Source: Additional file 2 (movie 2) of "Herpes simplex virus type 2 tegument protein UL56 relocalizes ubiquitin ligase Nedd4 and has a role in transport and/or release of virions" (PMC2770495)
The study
The authors use live-cell imaging, immunofluorescence and viral growth assays to study UL56, a viral tegument protein predicted to be a carboxyl-terminal anchored membrane protein, and its interaction with the host ubiquitin ligase Nedd4, in Vero cells (African green monkey kidney).

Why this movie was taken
It is part of the basic description of UL56 expressed without Nedd4-EGFP and without virus infection. Living cells were transfected with a plasmid for UL56 tagged at its amino terminus with the red fluorescent protein mRFP and imaged 48 h later on a confocal microscope. Red is mRFP-UL56; no other marker is shown. Single panel, 120 frames, one every 1.58 s, about 3 min in all; playback is 20 times faster than real time. No clock or scale bar is visible in the frames supplied.

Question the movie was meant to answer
Where in the cell is mRFP-UL56 found, and does its distribution change over time, and if so how?

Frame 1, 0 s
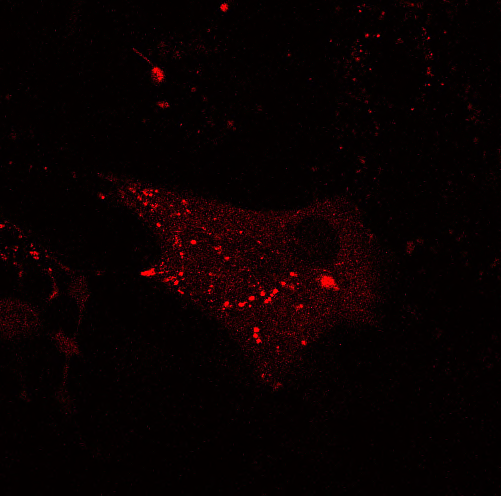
This Vero cell is making mRFP-UL56 without other viral proteins, so the protein's distribution depends on host machinery alone. UL56 is predicted to insert in membranes by a hydrophobic carboxyl-terminal tail, which would leave most of the protein, with its amino-terminal mRFP, facing the cytosol. Tail-anchored proteins generally insert after translation, often into the ER, and can then travel through the Golgi and onward in vesicles, which motors carry along microtubules. The movie asks which compartments hold UL56 and whether they move.

At the start, UL56 is concentrated in many discrete cytoplasmic puncta, as expected if it rides on vesicles or endosomes. They vary in size, crowd into the cell's tapering extensions, and in one place line up in a row toward the nuclear region, perhaps along a shared cytoskeletal track. The largest accumulation sits just beside the nucleus, where Golgi or recycling endosomes often gather, though an aggregate of overexpressed protein is also possible without an organelle marker. A weaker haze fills the cytoplasm, probably ER or uninserted protein, while the nucleus stays a dark oval, so UL56 is largely excluded from it. Neighbouring cells also contain puncta, at lower overall signal. A single frame cannot yet show whether any of these carriers move.

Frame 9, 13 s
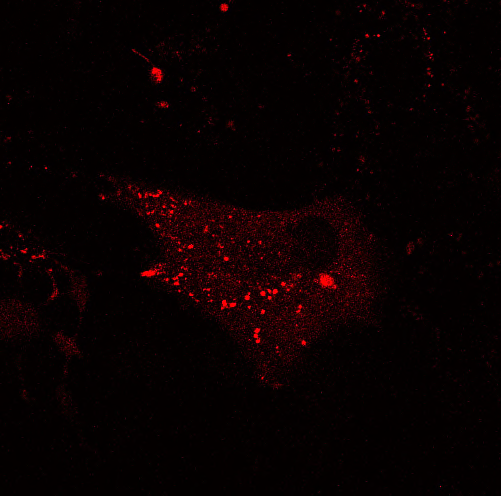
The host cell is moving UL56's carriers individually, so the puncta are dynamic cargo-like structures, not a fixed deposit. In the row leading to the nuclear region, one large punctum creeps outward and closes on its neighbour, while others in the same row hardly shift. Another bright punctum shows up just below the row by about 5 s and then moves slowly away from it, having either left the row or come into focus. The tight trio near the lower extension and the large juxtanuclear accumulation stay put, which rules out drift of the whole cell.

Smaller puncta in the upper extension rearrange most, many changing place between samples 2–3 s apart, and those in the neighbouring cell also shift. Such uneven behaviour fits vesicles that alternate between motor-driven runs and tethered pauses, although short jiggling could be diffusion. The juxtanuclear mass may be a stable Golgi or endosomal hub, or an aggregate. UL56 stays largely out of the nucleus, with little net redistribution.

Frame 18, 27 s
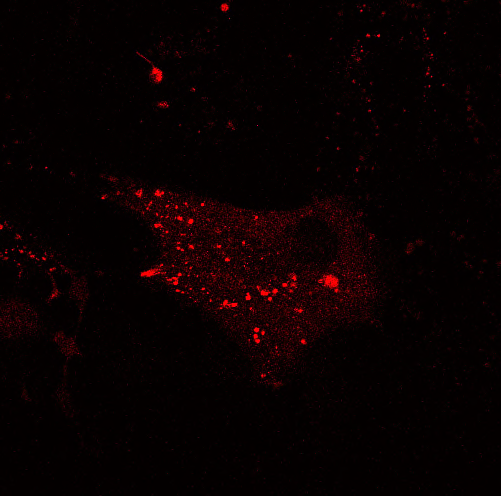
The host cell is now carrying UL56's larger puncta over appreciable distances. The punctum below the row keeps travelling away from it until it reaches the lower trio at about 22 s, then stops alongside. It covers almost half a nuclear width in roughly 9 s, mostly in one direction and in uneven steps. A second punctum, in the upper cytoplasm, moves away from the nucleus toward the extension, advancing most between 22 and 25 s. Such persistent runs ending in a pause suggest motor-driven vesicles more than free diffusion, probably on microtubules, although no motor or track is labelled. The arriving punctum remains distinct beside the trio, so this may be tethering or crowding rather than fusion.

The juxtanuclear accumulation also creeps slightly away from the row while the trio holds position, so it is not completely fixed, as I implied earlier. The nearby pair swings from upright to nearly sideways. UL56 remains cytoplasmic overall, with the nucleus still dark.

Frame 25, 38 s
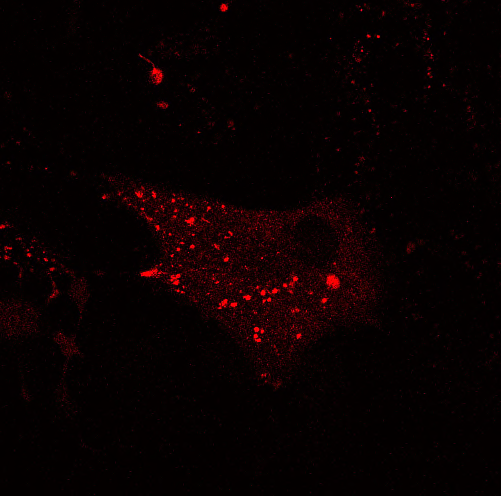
The host cell is moving UL56 carriers both away from the juxtanuclear accumulation and toward one another. A small punctum touching the accumulation's edge at 27 s stays there until 30 s, slips round its far side, and by 38 s stands clear of it, about a third of a nuclear width from where it began. This fits a vesicle leaving a Golgi or endosomal hub, but it was already distinct at 27 s, so it may only have been docked there, and budding was not seen.

In the upper cytoplasm, a smaller punctum closes on a larger one between 27 and 32 s, and they remain as a single bright body to 38 s. Endosomes often tether and fuse this way, though two vesicles closer than the optics can separate would look the same. The lone punctum in the lower cytoplasm creeps toward the nucleus, while the trio and its companion, and most of the row, hold position. Local traffic therefore continues with no clear net redistribution of UL56, and the nucleus stays dark.

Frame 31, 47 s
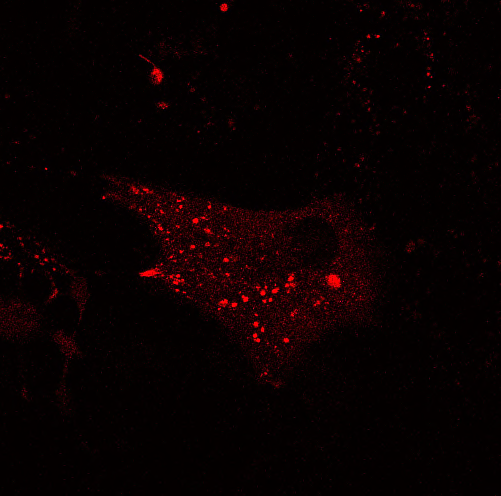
The host cell can redirect a UL56 carrier. The lone punctum in the lower cytoplasm, which had crept toward the nucleus, stays nearly still until about 41 s, then turns, first sideways toward the trio and by 47 s away from the nucleus, covering about a quarter of a nuclear width in uneven steps. It takes a new path rather than retracing the old one, so a vesicle switching to a crossing microtubule would explain it, as would a change between opposing motors, probably dynein and kinesin, or a slack or moving track.

Clusters also loosen. The uppermost member of the trio group shifts toward the row, mainly between 43 and 44 s, so that association was at least partly loose tethering or crowding. In the upper cytoplasm, a second punctum appears against the bright body by 41 s and stands clear by 47 s. This weakens my suggestion of fusion there: the two may only have overlapped, although fission or a newcomer is possible.

The juxtanuclear accumulation barely moves, while the punctum beside it dims and elongates, perhaps by tubulation or tilting out of focus. UL56 remains cytoplasmic, without net redistribution.

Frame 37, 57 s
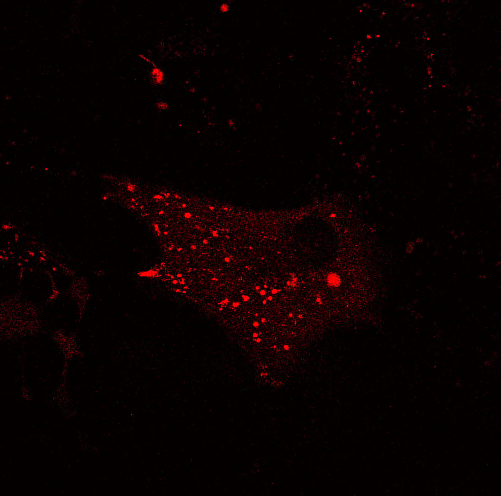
The host cell is sending a UL56 carrier back the way it came. The punctum that had run from the row to the trio's side by 22 s, and waited there about 25 s, now leaves the trio and creeps back toward the row along nearly the same line, about a fifth of a nuclear width between 47 and 57 s. Retracing a path at a slower pace fits a vesicle re-engaging an opposing motor on one track, probably a microtubule, though neither is labelled.

Direction also differs between neighbours, which argues against cytoplasmic flow. In the upper cytoplasm, a large punctum jumps toward the extension between 49 and 51 s, about a quarter of a nuclear width, then parks. Beside it, another creeps steadily the other way, toward the nucleus.

The lone lower punctum continues away from the nucleus until 51 s, then stops. An elongated body below the inner end of the row resolves into two puncta by 55–57 s, by fission or separation of adjacent vesicles. A bright punctum stands clear at the nucleus's far edge at 57 s, arriving rapidly or entering focus. The juxtanuclear accumulation holds position and the nucleus stays dark: UL56 traffic continues without net redistribution.

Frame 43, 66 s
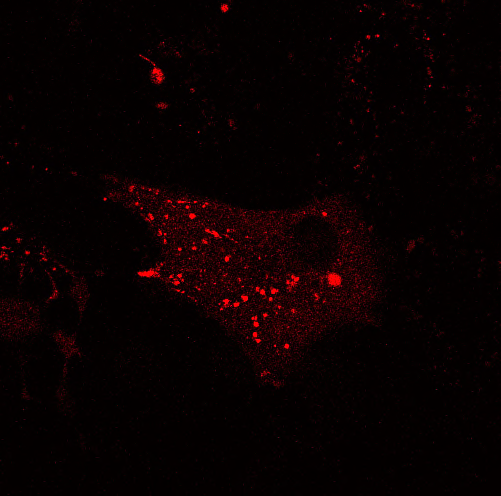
The host cell is now moving a UL56 carrier along the margin of the nucleus. The punctum that stood clear at the nucleus's far edge at 57 s runs along that edge toward the upper extension, covering roughly a third of a nuclear width by 62 s, then slips back a little and pauses. A run, brief reversal and pause fit a vesicle switching between motors or tethers.

Between the row and the lower trio, two carriers pass each other. The one going back toward the row stops at about 62 s, having undone most of its earlier run. A punctum leaves the row's lower side at about 60 s and appears to reach the top of the trio group by 65 s, extending the chain without visible fusion. Two-way traffic over the same short stretch suggests a shared path with opposing motors.

In the upper cytoplasm, a compact body becomes irregular around 60 s, and by 63–66 s a streak stretches toward the nucleus. Motor pulling could draw an endosome into a tubule like this, but several small vesicles in line, or one moving during the scan, would look similar. The pair below the row separates and fades. The juxtanuclear accumulation stays put, and UL56 remains excluded from the nucleus.

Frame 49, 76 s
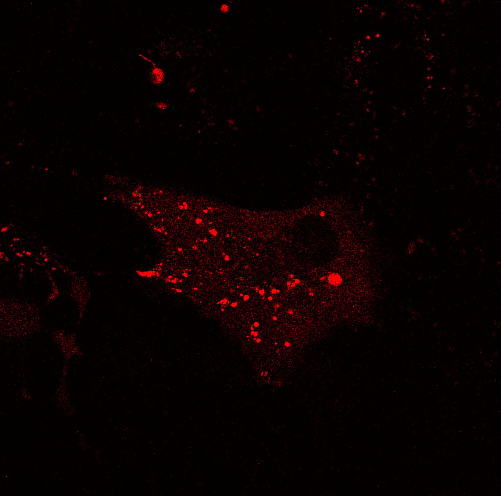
The host cell is reshaping UL56's carriers as well as moving them. In the upper cytoplasm, the streak that reached toward the nucleus loses its faint tail by 68 s, stays elongated until about 73–74 s, and is compact by 76 s. A tubule recoiling once its pull is released would behave this way, but so would a line of small vesicles dispersing, so this does not settle which one I saw. A large punctum nearby creeps toward the nucleus, about a fifth of a nuclear width in 10 s, slow enough to suggest an opposed or intermittently engaged motor.

Along the upper margin, a linear array of carriers breaks into clusters from 73 s, consistent with vesicles leaving a shared track. In the lower trio group, the larger members hold their places while the small material that had settled on top slips down past the top member and lodges beside the gap by about 73 s, so the group now forms an arc without visible fusion. Small carriers can therefore pass a parked one. A nearby punctum moves away.

The punctum at the nucleus's edge stays nearly parked, as does the juxtanuclear accumulation. UL56 remains cytoplasmic, without net redistribution.

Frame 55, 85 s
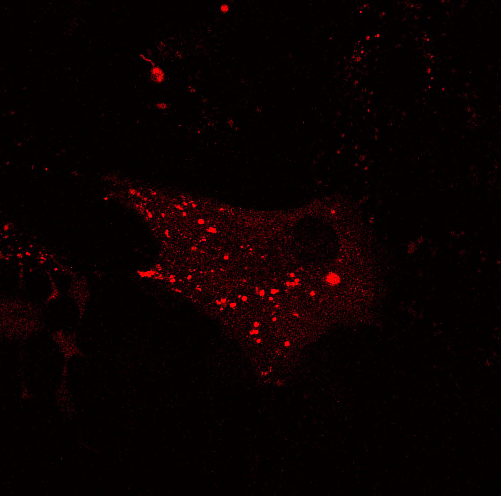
The host cell has reversed the UL56 carrier at the nuclear margin, again suggesting that transport direction is set vesicle by vesicle. Having run toward the upper extension and parked, the punctum now heads back along the nucleus's upper edge. It creeps until about 82 s, then moves faster, covering about a quarter of a nuclear width by 85 s. That fits a restrained vesicle re-engaging an opposing motor, probably on a microtubule. It also looks smaller and dimmer by the end, probably because it is leaving the focal plane.

Elsewhere, contacts between carriers loosen and re-form. The compact body in the upper cytoplasm spreads into side-by-side lobes by 81–82 s, looks tighter at 84 s and lengthens again at 85 s. This favours adjoining vesicles or a deformable endosome over a rigid aggregate. The cluster at the row's outer end resolves into separate puncta, while the lower trio group largely holds.

The juxtanuclear accumulation creeps only slightly toward the row. UL56 remains cytoplasmic, without net redistribution.

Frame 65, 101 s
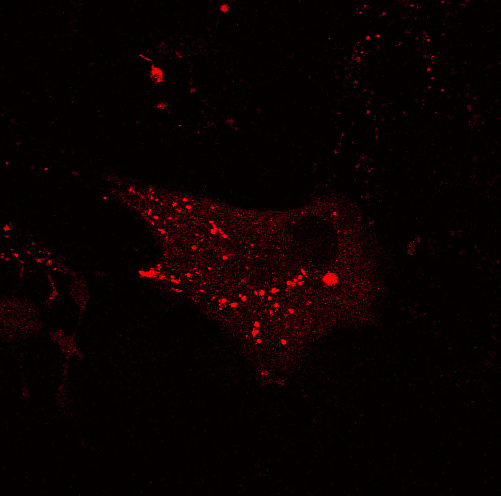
The host cell is bringing UL56 carriers together in two places. In the upper cytoplasm, a round punctum stays beside an elongated body until 88 s, closes on it by 93 s, and a streak then points toward the nucleus until 101 s. By 98–101 s separate bright spots along it favour tethered vesicles or one beaded tubule over complete fusion. In either case, membranes seem to be making contact repeatedly here.

Near the row, a faint punctum on its lower side shifts toward it by about a quarter of a nuclear width between 88 and 93 s, then nearly stops. The punctum between the row and the juxtanuclear accumulation creeps rowward until 98 s, and probably joins the row's inner end by 101 s. These paths suggest short motor-driven runs ending at a shared docking region.

The carrier at the nuclear margin has stalled again, while the lower trio barely moves. The accumulation creeps slightly toward the row. UL56 remains cytoplasmic, without net redistribution.

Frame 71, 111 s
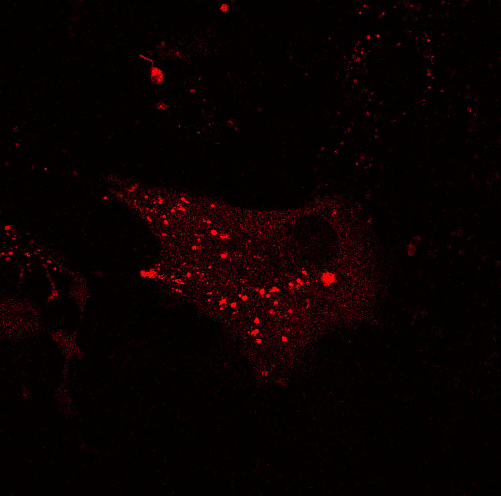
The host cell is taking apart the streak-like UL56 assembly in the upper cytoplasm. It still reaches toward the nucleus at 103 s, shortens by 104 s, and by 106 s has resolved into a round punctum that barely moves, a short dash on its nuclear side and a fainter spot toward the cell margin. The pieces then stay apart to 111 s. Either a tubule pinched into vesicles or tethered vesicles let go. Lasting separation weighs against full fusion, but a thin connection could escape detection.

Carriers toward the upper extension regroup every few seconds, some appearing briefly as short streaks, consistent with fast runs during the scan. By contrast, the lower trio's top member shifts only slightly toward the row, reopening a gap by 111 s, while the lone punctum creeps the same way. At the row's inner end, one member closes on its neighbours nearer the nucleus.

The carrier at the nuclear margin remains stalled, and the juxtanuclear accumulation shifts marginally toward the row. UL56 is still cytoplasmic, without net redistribution.

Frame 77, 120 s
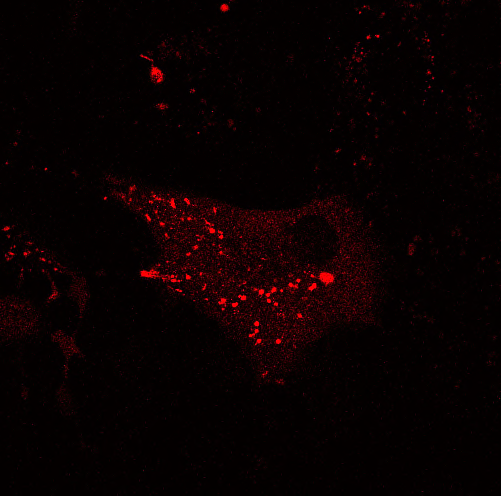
The host cell is sending UL56 carriers from the row back toward the juxtanuclear accumulation. An elongated punctum at the row's inner end moves faster after 117 s, covering about a quarter of a nuclear width before lying beside the accumulation, still separate at 120 s. A smaller one, parked on the row's nuclear side until about 117 s, heads the same way and has closed about half its gap by 120 s. Docking at the row therefore looks reversible, and the accumulation may receive carriers as well as release them, as a Golgi or endosomal hub would. No merger is visible.

Below the row, another punctum moves away from it, mostly between 112 and 114 s, then nearly stops, while the lone punctum creeps toward the trio. In the upper cytoplasm, a thin streak appears on the round punctum's outward side by 115 s and touches it by 117–118 s, through a new tubule or a small vesicle docking.

The nuclear-margin carrier fades after 114 s, probably leaving the focal plane. UL56 remains cytoplasmic, without net redistribution.

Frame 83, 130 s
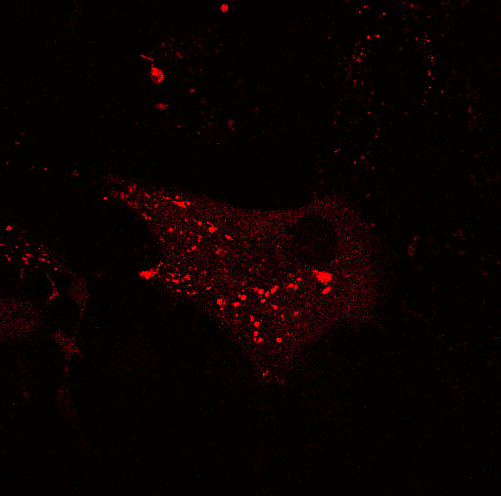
The host cell carries the UL56 carrier that had come from the row around the juxtanuclear accumulation instead of merging the two. The elongated punctum slides along the accumulation's underside by about a quarter of a nuclear width, mostly between 120 and 126 s, then stalls, close but still distinct at 130 s. The smaller carrier that followed it from the row wavers nearby until 123 s, touches the accumulation by 125 s and stays as a small projection facing the row. Because a separate punctum approached first, docking explains this projection better than a new tubule. Both stalls fit tethering at a Golgi or endosomal hub, although tracks passing an aggregate would look similar.

In the lower trio group, the side member resolves into two puncta at 123 s, which run opposite ways. One passes the top member toward the row, about a third of a nuclear width by 130 s; the other slips down to the group's foot. Fission, or separation of two adjacent vesicles on different motors, would do this.

In the upper cytoplasm, the thin streak touching the round punctum lasts to about 123 s, then gives way to a separate spot, so that contact was reversible. Near the upper margin, carriers crowd into an elongated body by 130 s. UL56 remains cytoplasmic, without net redistribution.

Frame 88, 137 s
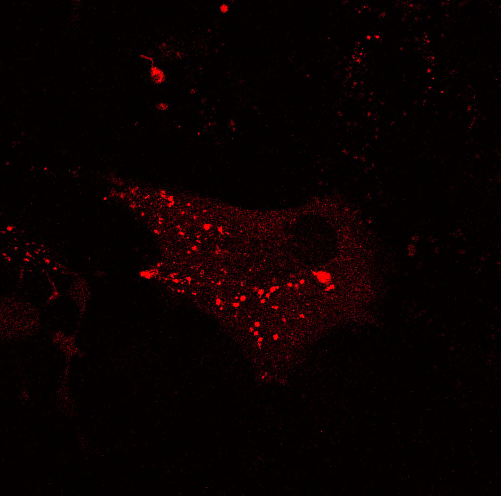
The host cell turns a UL56 carrier back at the lower trio. The punctum that had run past the trio's top member toward the row reverses at about 131 s and slips back past it, about a quarter of a nuclear width by 137 s. Its former neighbour has by 133 s rounded the group's foot and hangs on the side facing the extension's tip. A reversal beside parked members fits a vesicle switching motors on one track, and close packing does not stop transport.

In the upper cytoplasm, a short dash on the nuclear side of the round punctum approaches slowly. At 133 s a thin line spans the gap, and by 134 s the dash lies about half as far away. The two then move off toward the extension, still separate. A shortening membrane tubule would behave this way, but so would a fast vesicle smeared by the scan. The crowded body near the upper margin resolves into puncta by 134 s, which favours clustering there over fusion.

The carrier stalled at the juxtanuclear accumulation creeps slightly farther round it, still distinct. The projection facing the row pulls almost clear at 133–134 s, then touches again by 136 s, so that docking is loose. UL56 remains cytoplasmic, without net redistribution.

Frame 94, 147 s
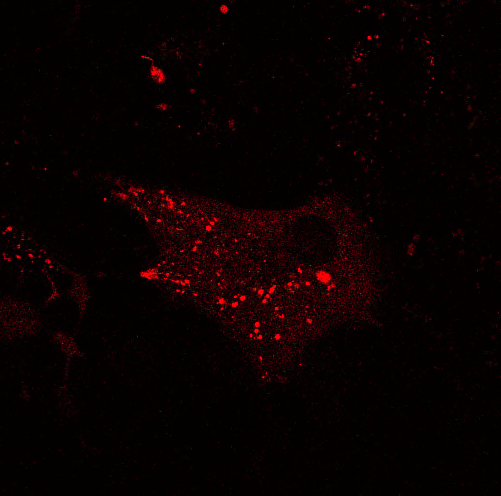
The host cell releases a UL56 carrier from the juxtanuclear accumulation. The small carrier docked on the row-facing side since about 125 s stretches away at 139 s, stands clear by 141–142 s, then slows beside the row's inner end, having travelled about a third of a nuclear width by 147 s. It stops close to where its trip to the accumulation began, so this looks like a visit of about 15 s. That favours a docked vesicle letting go over a tubule pinching off, and suggests transient contact rather than delivery. The carrier stalled on the underside stays close but dims.

At the lower trio's foot, the small carrier that rounded it separates by 142 s and heads toward the extension's tip, about a quarter of a nuclear width, while the group's larger members mostly hold. Beneath the row's inner end, a punctum runs away from the row until about 142 s, then parks. In the upper cytoplasm, the compact spot closes on the round punctum by 144 s; they end as a short chain of distinct spots, favouring tethering over fusion.

UL56 remains cytoplasmic, without net redistribution.

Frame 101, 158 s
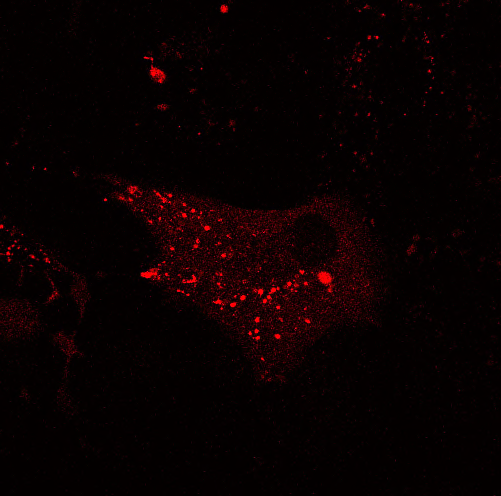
The host cell is reorganising UL56 carriers near the pointed side corner between its two extensions. A string of small puncta just inside the corner draws into a streak by 155 s, which is bent into a hook by 158 s. Vesicles crowding where tracks cross would look like this, as would a flexible tubule; no membrane marker separates these. The bright wedge at the corner itself stays put.

In the upper cytoplasm, the short chain beside the round punctum disperses by 152 s while the round punctum stays, further evidence that such contacts are loose tethering. Farther in, a faint punctum brightens by 155 s, probably by rising into focus. The lower trio's top member, still until 155 s, then shifts toward the row and opens a gap.

The carrier released from the juxtanuclear accumulation has nearly stopped by the row, and the accumulation, now rounder, keeps a small spot at its underside. UL56 remains cytoplasmic, without net redistribution.

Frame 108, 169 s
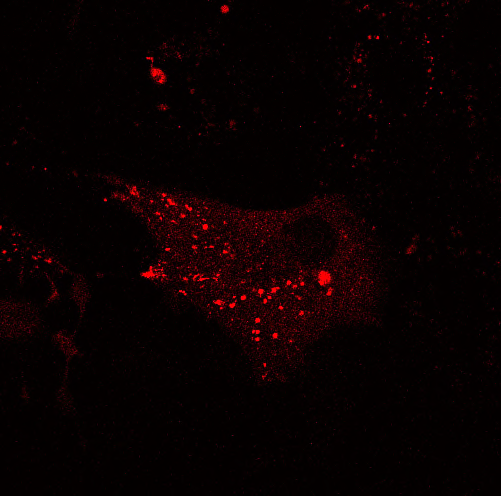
The host cell is spreading the hooked UL56 assembly near the side corner back out along the cytoplasm. The hook shrinks to a clump of spots by 164 s, and by 166–167 s short streaks reach from it toward the cell interior, ending as a broken string at 169 s. This favours many small vesicles moving along a shared track over one flexible tubule, though a tubule that fragmented would look similar. The wedge at the corner persists.

In the lower extension, the small carrier heading for the tip advances slowly. A thin line joins it to the tip at 166 s and is gone by 169 s, either a brief tubule or a fast vesicle smeared by the scan. Above it, the trio's side member draws in, and the group settles into a tight column. The punctum beneath the row's inner end creeps rowward, about a fifth of a nuclear width.

The juxtanuclear accumulation keeps its small neighbour at the underside, without visible merging. UL56 remains cytoplasmic, without net redistribution.

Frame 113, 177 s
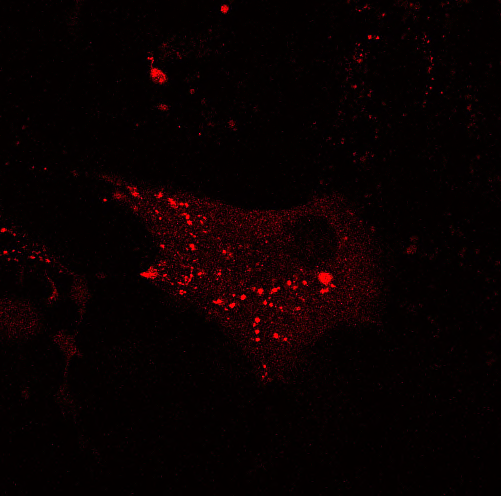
The host cell is turning a line of small UL56 carriers near the side corner. The broken string running inward at 169 s bends by 172 s and stands almost crosswise by 174–175 s, then breaks into spots by 177 s. Carriers switching between crossing microtubules could do this, as could a flexible tubule that later fragments.

In the upper cytoplasm, the long-parked round punctum is gone from its place at 177 s, and a body of similar brightness appears about a third of a nuclear width nearer the upper extension. This is probably the same carrier after one fast run of under 2 s, the abrupt release expected of a tethered vesicle engaging a motor, although loss of focus and a separate arrival cannot be ruled out.

At the juxtanuclear accumulation, the underside neighbour stretches against it around 172 s and becomes two or more spots by 177 s. That fits exchange at a hub, through fission or a clustered pair separating. A streak below the row at 174–175 s gives way to a detached punctum by 177 s, probably another carrier leaving. In the lower trio group, the side member moves into the gap beneath the top one, still without visible fusion. UL56 remains cytoplasmic, without net redistribution.

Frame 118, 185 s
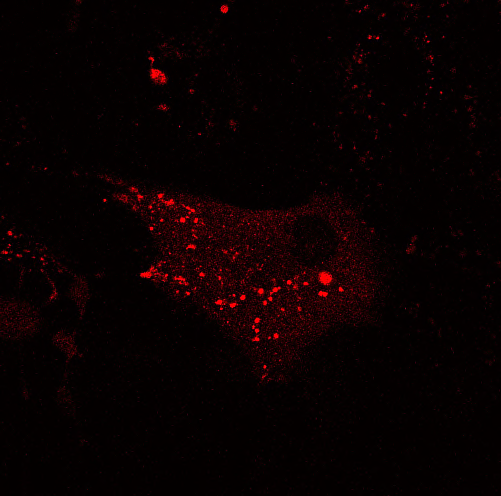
The host cell releases another UL56 carrier from beside the juxtanuclear accumulation. The outermost spot there creeps away from 180 s and stands clear by 182–185 s, about a sixth of a nuclear width farther out, while the underside pair stays and the accumulation again looks round. This fits a vesicle untethering from a hub; it was already distinct, so budding was not seen.

Near the lone punctum in the lower cytoplasm, a small companion passes from one side to the other, toward the trio, between 177 and 180 s, then stays close, as a vesicle skirting its neighbour on a track would. The crosswise string near the side corner again points inward at 179–180 s, then breaks into a clump by 183–185 s, favouring clustered vesicles over one stable tubule.

After three minutes, individual carriers have run, reversed, paused and regrouped, yet UL56 remains in cytoplasmic puncta and largely outside the nucleus. Transport is thus local and probably cytoskeletal; which organelles are involved remains open without markers.

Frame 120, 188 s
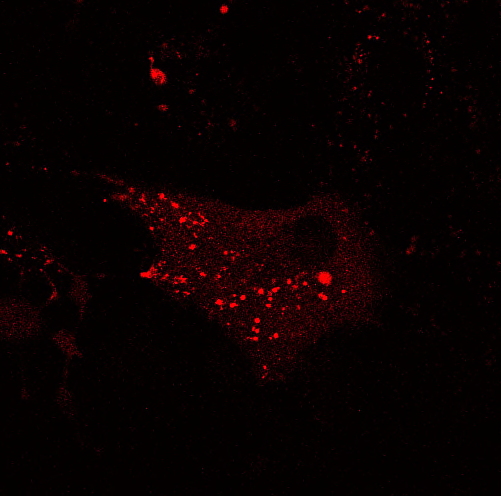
The host cell is still rearranging UL56 carriers as the recording ends. In the upper cytoplasm, small carriers beside a bright, parked punctum shift toward the nuclear side by about a quarter of a nuclear width. They appear as a short streak at 186 s and as a cluster of spots at 188 s. A microtubule-based run would explain this, with the streak either a brief tubule or a vesicle smeared by the scan. Nearer the upper extension, an elongated body moves slightly the same way and becomes compact.

The carrier released from beside the juxtanuclear accumulation creeps farther away, while the remaining underside pair tilts without visibly merging with it. The lower trio group holds, but its foot member gains a faint sideways extension, a short tubule or an adjoining small vesicle.

UL56 therefore stays in mobile cytoplasmic puncta, a juxtanuclear body and a diffuse haze, largely outside the nucleus. Its carriers change position continually without net redistribution. Motors are likely, but neither they nor the organelles are identified here.

